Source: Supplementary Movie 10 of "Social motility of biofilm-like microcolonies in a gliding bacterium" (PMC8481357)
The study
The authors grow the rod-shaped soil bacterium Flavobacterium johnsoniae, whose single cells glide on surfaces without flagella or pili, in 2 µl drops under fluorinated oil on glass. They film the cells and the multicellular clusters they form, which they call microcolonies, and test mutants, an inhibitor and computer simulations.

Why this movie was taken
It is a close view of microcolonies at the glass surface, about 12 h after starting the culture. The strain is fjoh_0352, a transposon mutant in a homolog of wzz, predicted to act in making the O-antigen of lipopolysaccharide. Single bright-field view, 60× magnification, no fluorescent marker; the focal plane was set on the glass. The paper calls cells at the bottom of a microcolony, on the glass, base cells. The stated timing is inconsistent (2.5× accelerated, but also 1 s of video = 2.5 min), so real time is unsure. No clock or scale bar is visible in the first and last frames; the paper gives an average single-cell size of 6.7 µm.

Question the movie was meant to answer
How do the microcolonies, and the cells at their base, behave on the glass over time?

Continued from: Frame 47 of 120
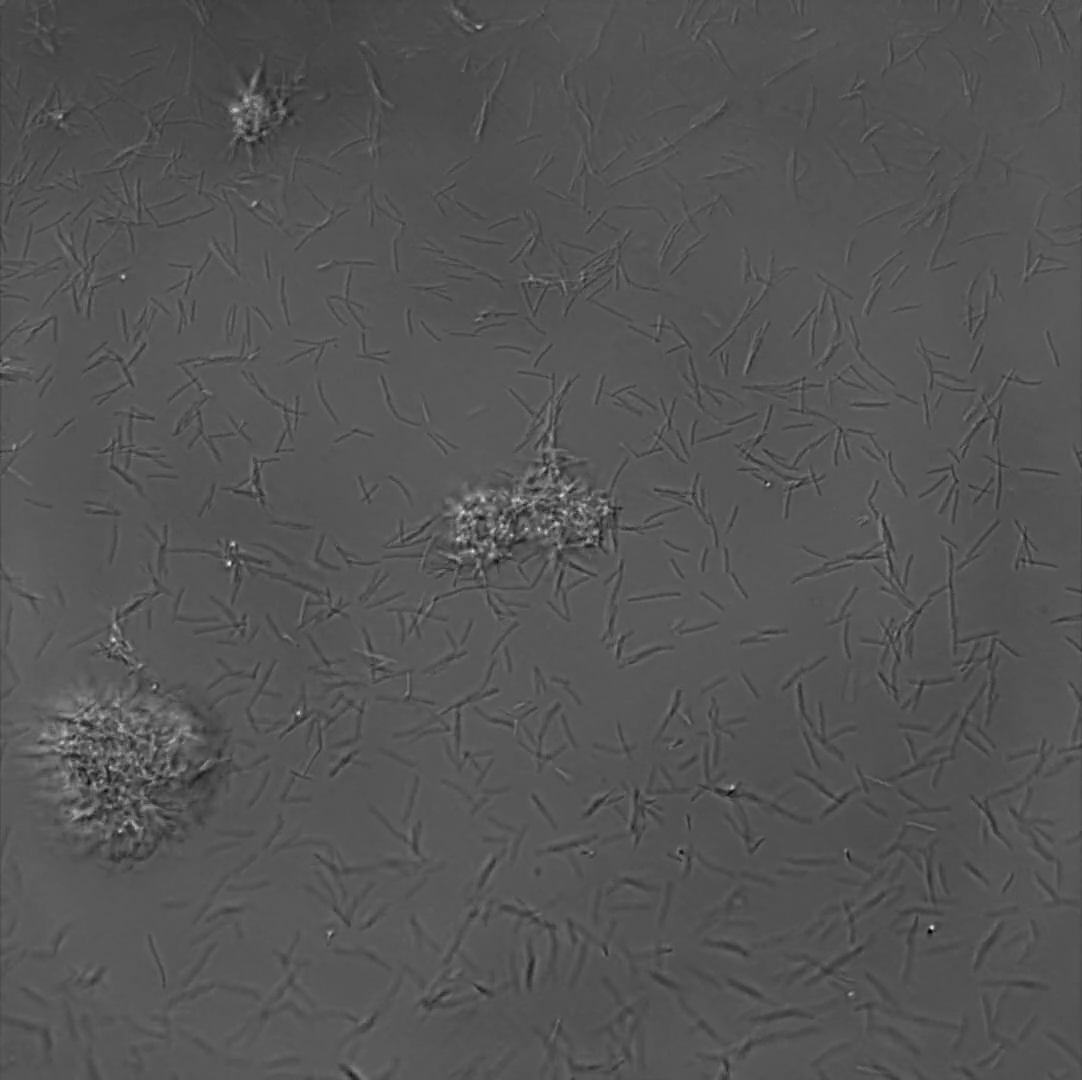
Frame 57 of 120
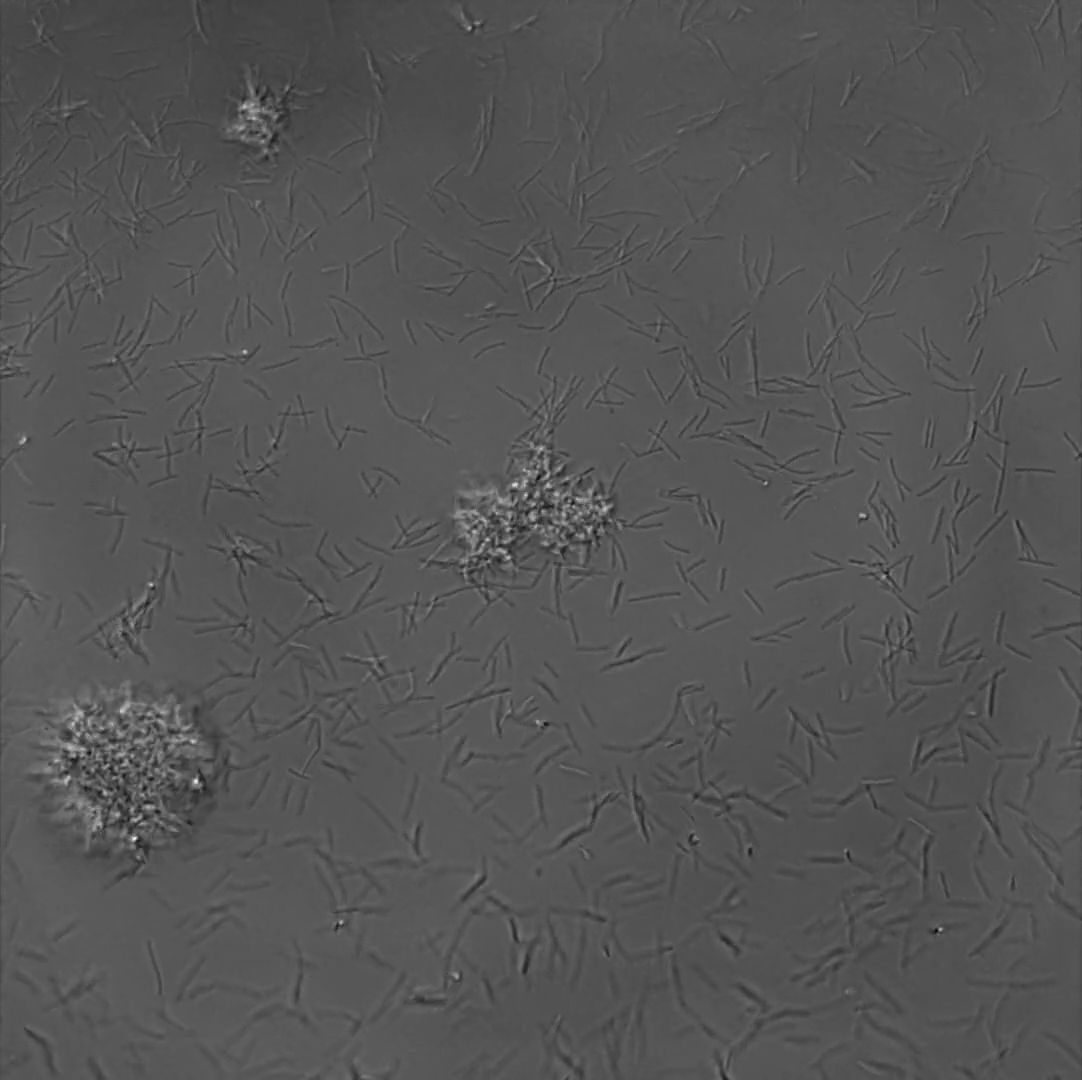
The bridge to the largest microcolony fails. The chain still reaches the rim early in the interval, then parts about midway. Its remaining rods gather into an elongated bundle about a cell length from the cluster, still continuous at its far end with neighbouring rods. Adhesins at the rim probably released while cell–cell contacts within the bundle held, though the end rods may instead have left the chain and entered the cluster. The cluster barely shifts, so the link transmitted little net pull, or base cells resisted it. Those base cells stay active: a group of aligned rods appears near the lower edge late on, then disperses.

The joined pair has not continued toward a round mass. Its left half draws inward only slightly, by about a quarter of a cell length, and the lower notch remains while the right half peaks where the strand enters. The strand's root is thicker and its outer rods splay, which fits cells joining there, although outward movement from the cluster could look the same. The small microcolony becomes more irregular without travelling far.

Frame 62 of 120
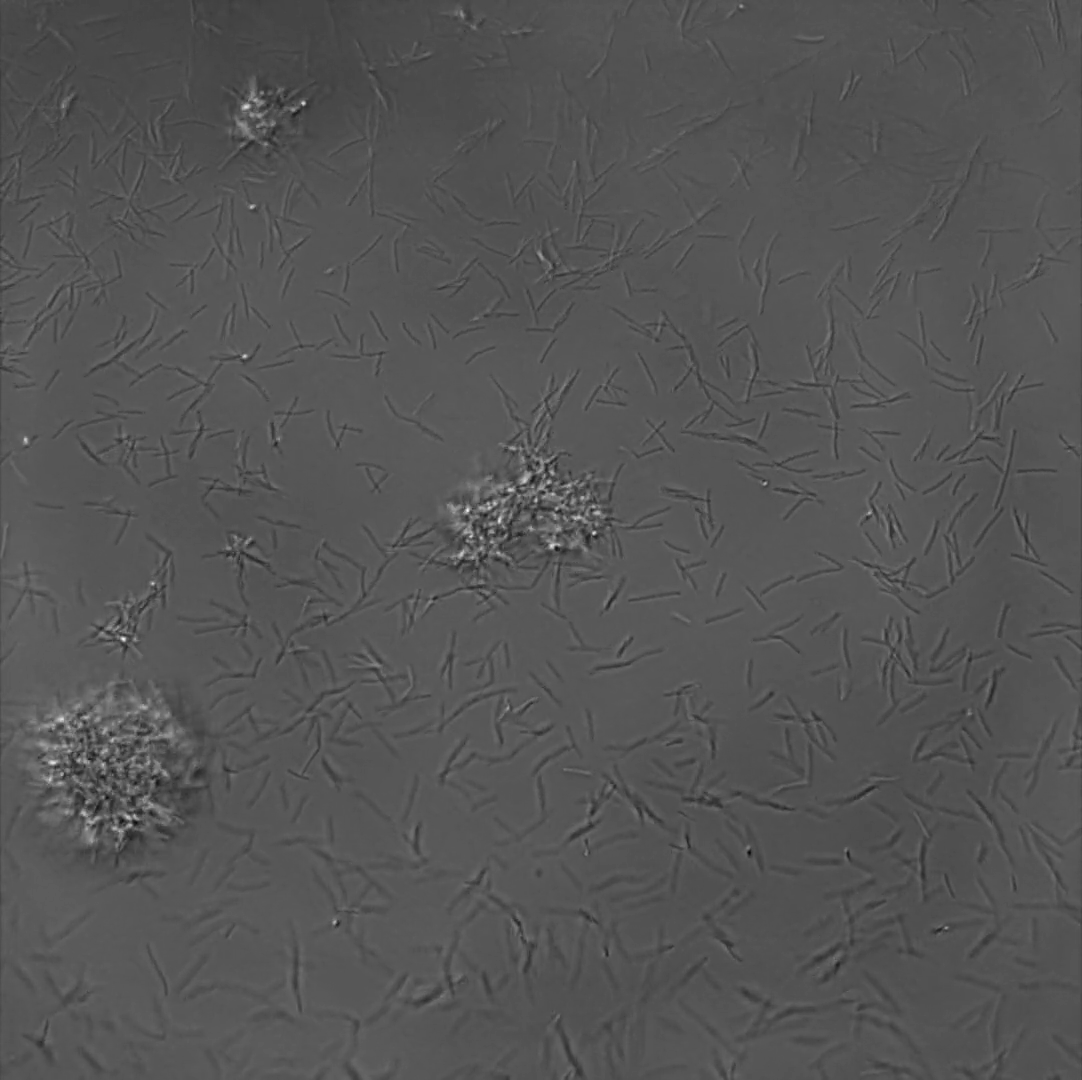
The largest microcolony has reversed, crawling about half a cell length back toward the field edge, mostly in the second half of the interval, while many nearby single rods stay put. Its direction therefore does not persist, and the balance among its base cells probably flipped as they regripped the glass. Its sharply focused base seems to shift further than the blurred rim on the trailing side, as if base cells pull and upper cells follow, though tilting could look the same. Rods at its lower rim separate and stay behind on the glass.

The failed bridge does not re-form: its bundle gathers into a tuft at the end facing the cluster but keeps a narrow chain at the far end. Nearby, a loose star also tightens, so small groups are still cohering.

The joined pair keeps its lower notch, and its left half spreads slightly outward again. The strand's outer part thins into two prongs while its root stays dense, through entry into the cluster or departure of rods.

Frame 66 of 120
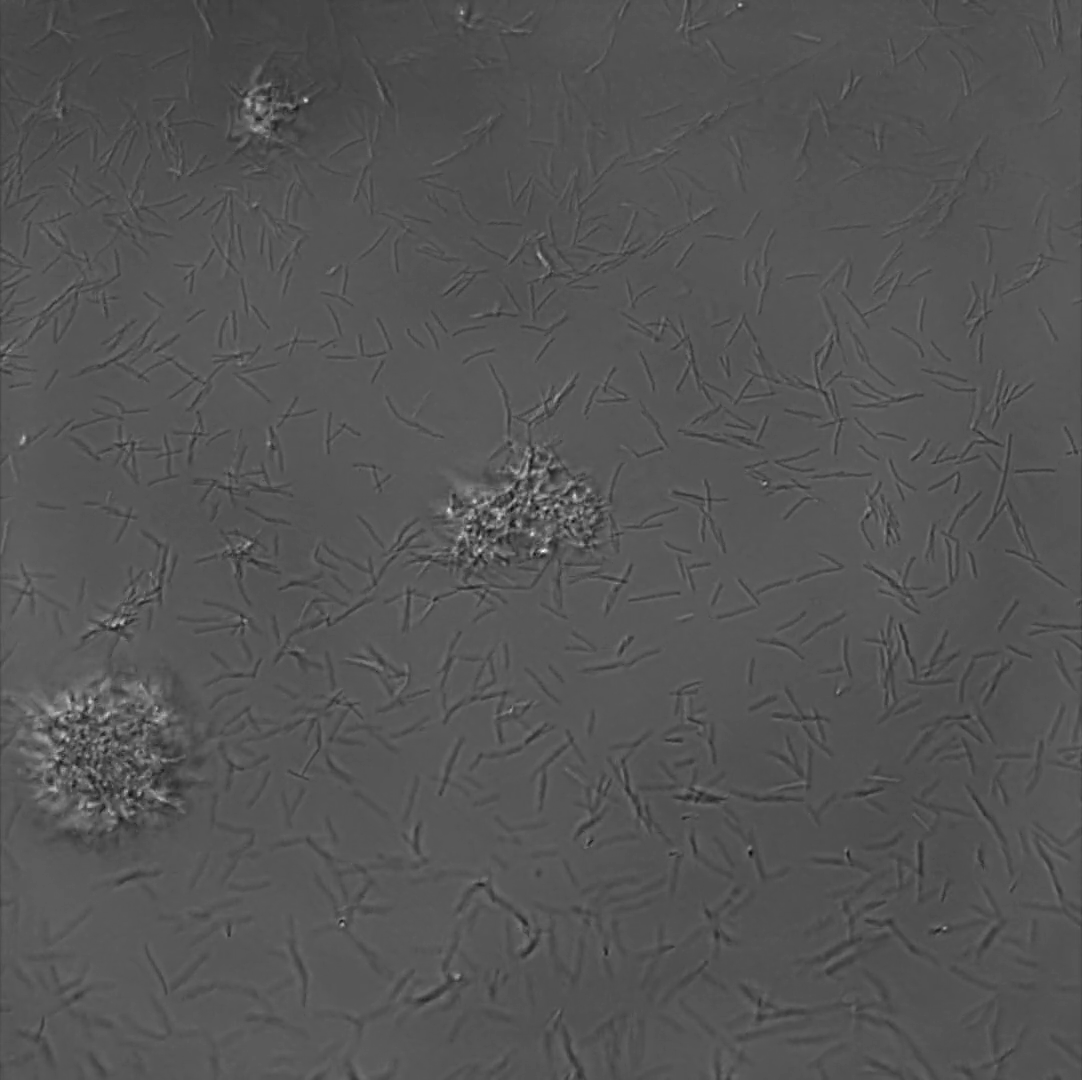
The largest microcolony turns toward the tuft. It moves only slightly further toward the field edge, but by about half a cell length toward the tuft: its rear edge draws in by slightly more than half a cell length and the edge facing the tuft advances by a third to a half. Its footprint stays about the same, so it is travelling as a unit rather than shrinking. Having reversed and then turned, its base cells seem to have no fixed direction; their balance of traction probably shifts as they regrip, although pull from above or tilting could contribute. A bundle of aligned rods appears near its lower rim midway, then disperses, another sign of rapid reorientation at the base. The tuft pulls in its projections toward the cluster and tightens around its chain, leaving a gap, so no bridge has re-formed.

In the joined pair, the strand's dense root shortens into the right half's peak, while its outer prongs thin to a few rods, with only a slender link left. This fits part of the strand entering the cluster and part being released. The pair becomes more triangular, with a shallower lower notch, so merging has resumed slowly.

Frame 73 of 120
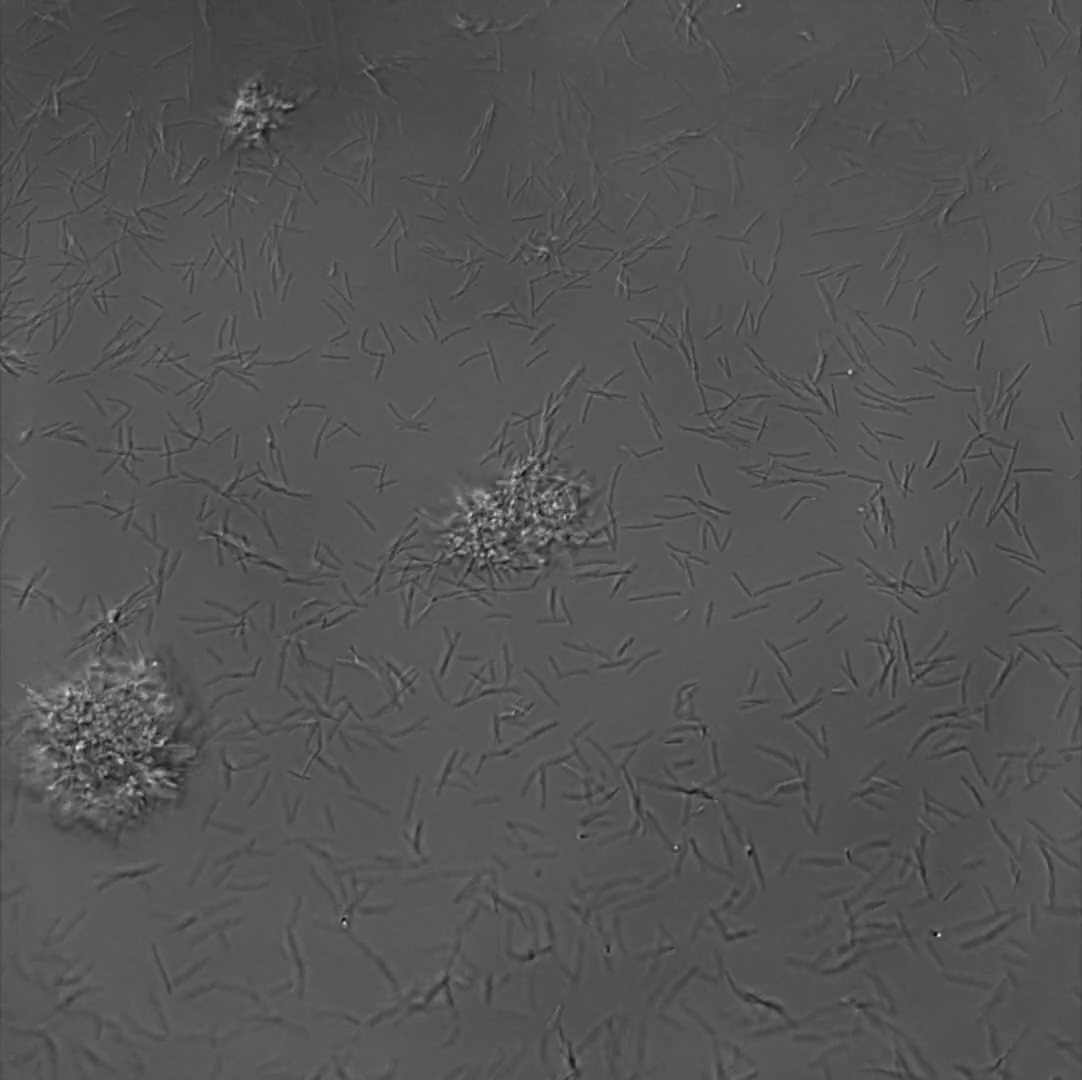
The largest microcolony keeps travelling toward the tuft, and the two come into contact again, with both sides contributing. The tuft first draws out along its chain, then splays rods toward the cluster. The cluster's facing rim advances by roughly three-quarters of a cell length, in one step early in the interval and another near its end, and its opposite edge follows by about half, so the cluster translocates while stretching a little. Base cells on the facing side probably win traction, or SprB on bridging rods pulls rim cells outward; overlap without adhesion is still possible.

The joined pair has almost lost its lower notch and its right edge draws inward, leaving a single, slightly elongated mass. Merging is slow but now nearly complete in outline. A continuous bundle of aligned rods again links the strand to the peak, so the apparent release noted earlier was partial or temporary.

Nearby, a loose star realigns into a short chain, showing that such small groups readily switch between radial and end-to-end or side-by-side contacts. The small microcolony becomes more compact and shifts by less than half a cell length.

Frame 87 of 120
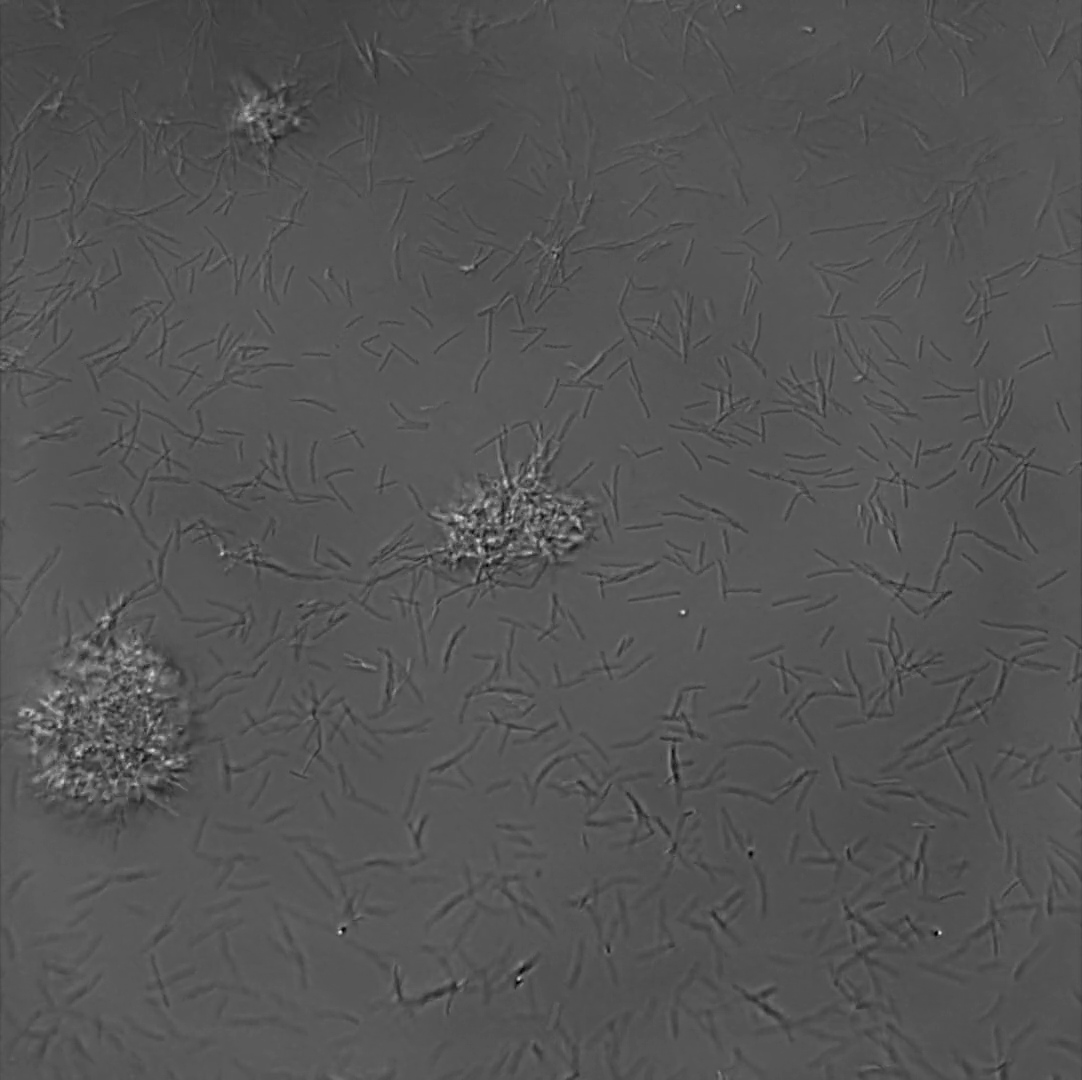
The largest microcolony has now closed on the tuft and joined it. Its facing side draws out progressively into a peak, most clearly in the second half of the interval, until it is continuous with the tuft's dense root. The tuft hardly moves, and the cluster's rear edge follows by about half a cell length, so the cluster did most of the closing. Base cells probably supplied the traction, perhaps aided by tuft rods that gripped both glass and rim cells through SprB. Contact that outlasts the change in the cluster's shape now favours adhesion over overlap. Rods splay from the trailing rim, as if still touching the glass.

The joined pair settles into one flat-bottomed mass. Its strand loses outer length and splays into prongs above a thick root, through entry or release of rods. On its other flank, rods line up into a nearly continuous chain toward the tuft's chain. This could become a link between the two large microcolonies, but no pull along it is visible.

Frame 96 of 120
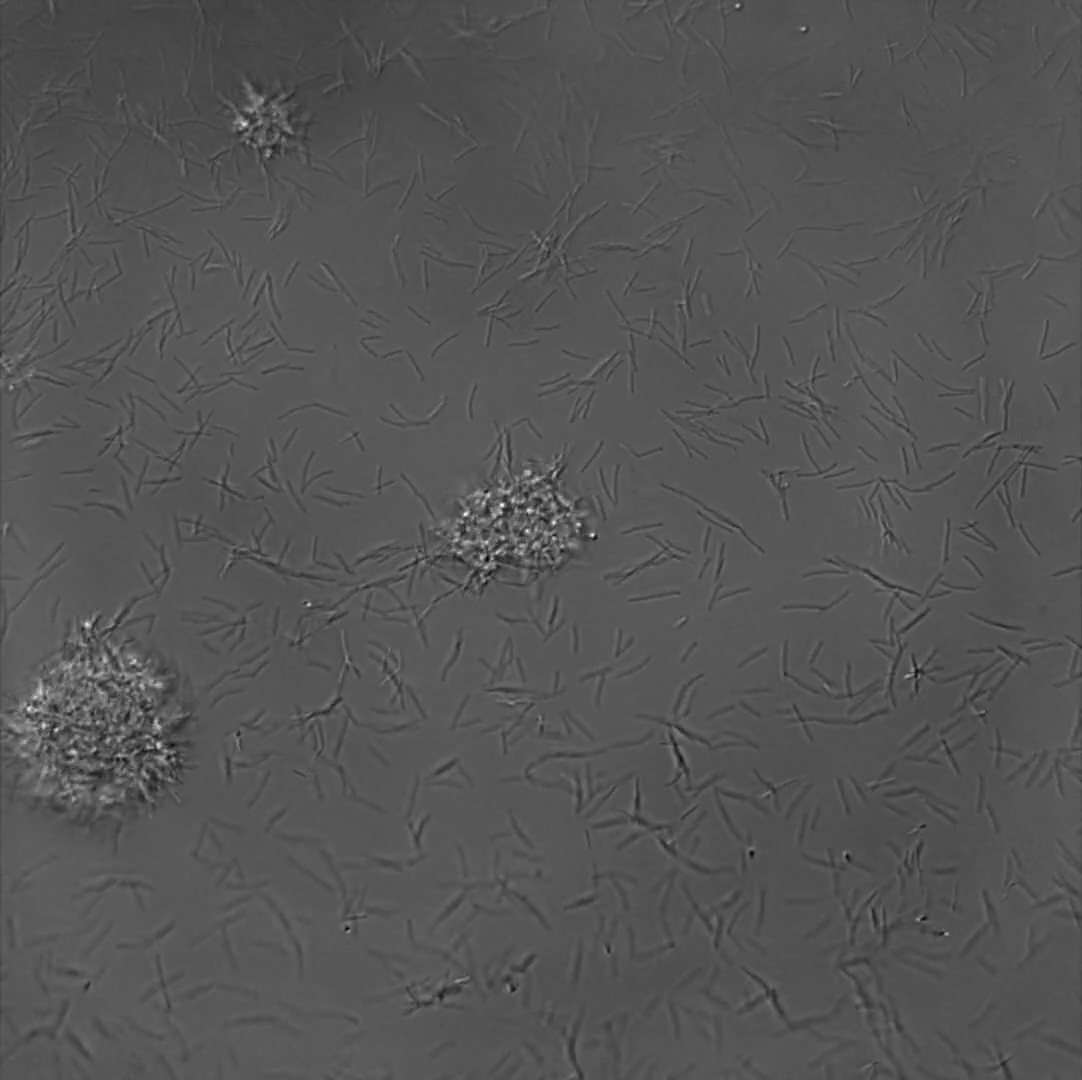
The largest microcolony is rounding up around the tuft it joined. The pear-shaped peak flattens as the body fills in beneath it, and the edge nearest the field boundary advances by roughly a third of a cell length while the opposite edge barely moves. The tuft's dense root shifts with the cluster, which supports true adhesion, and a thin line of rods still trails back along the old chain. Base cells on the far side have probably regained traction while cell–cell adhesion gathers the peak inward.

The joined pair also becomes more compact and less flat-bottomed. Its strand collapses from a tall bundle to a few separate prongs by about two-thirds of the interval. The smoother outline above its root fits partial incorporation, but some rods could simply have left across the glass.

Chains still converge on the pair's other flank without drawing the two large clusters together, so they transmit little net pull. The small microcolony stays in place but again projects rods radially, extending its reversible cycle.

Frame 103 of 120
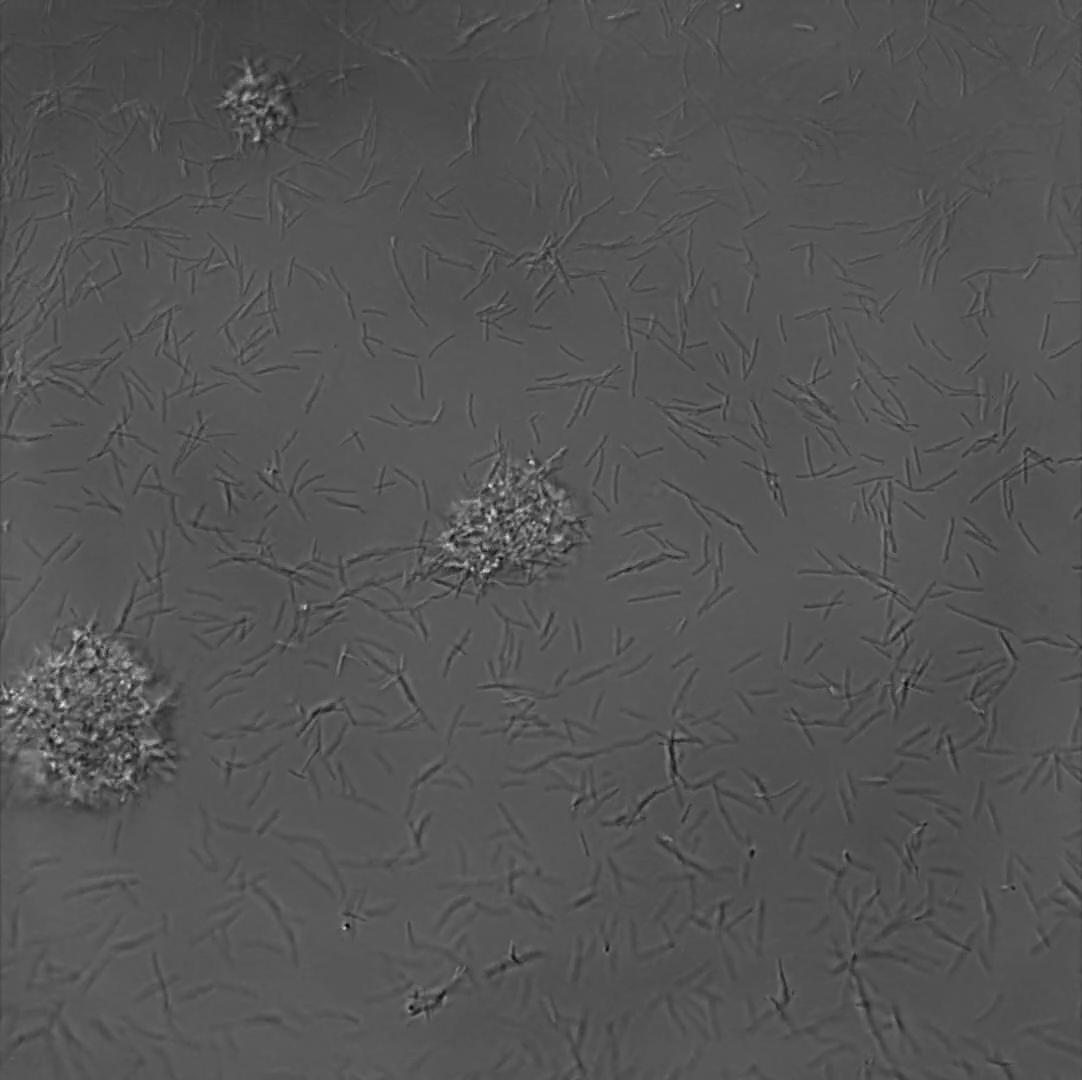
The largest microcolony is crawling again toward the field edge, by a little under half a cell length spread over the interval, until its leading rim meets the edge of view. Its trailing rim draws in throughout, while the lower rim first extends and then withdraws; the rods splayed there shorten, as expected if rear base cells release the glass and cohesion gathers them, though tilting out of focus could contribute. The absorbed tuft's peak briefly sharpens, then flattens into the body. Its old chain thins to a few aligned rods at the rim, so the cells outside are only weakly tied to the cluster.

The joined pair skews rather than rounding further. Its lower flank extends slightly toward the converging chains while the opposite upper corner keeps projecting rods. Chain rods may be pulling or entering there, but base cells crawling that way would look similar.

The small microcolony also shifts by more than half a cell length and draws in most of its spikes. Many nearby single rods hold position, so drift is unlikely and even this small group seems to generate net traction.

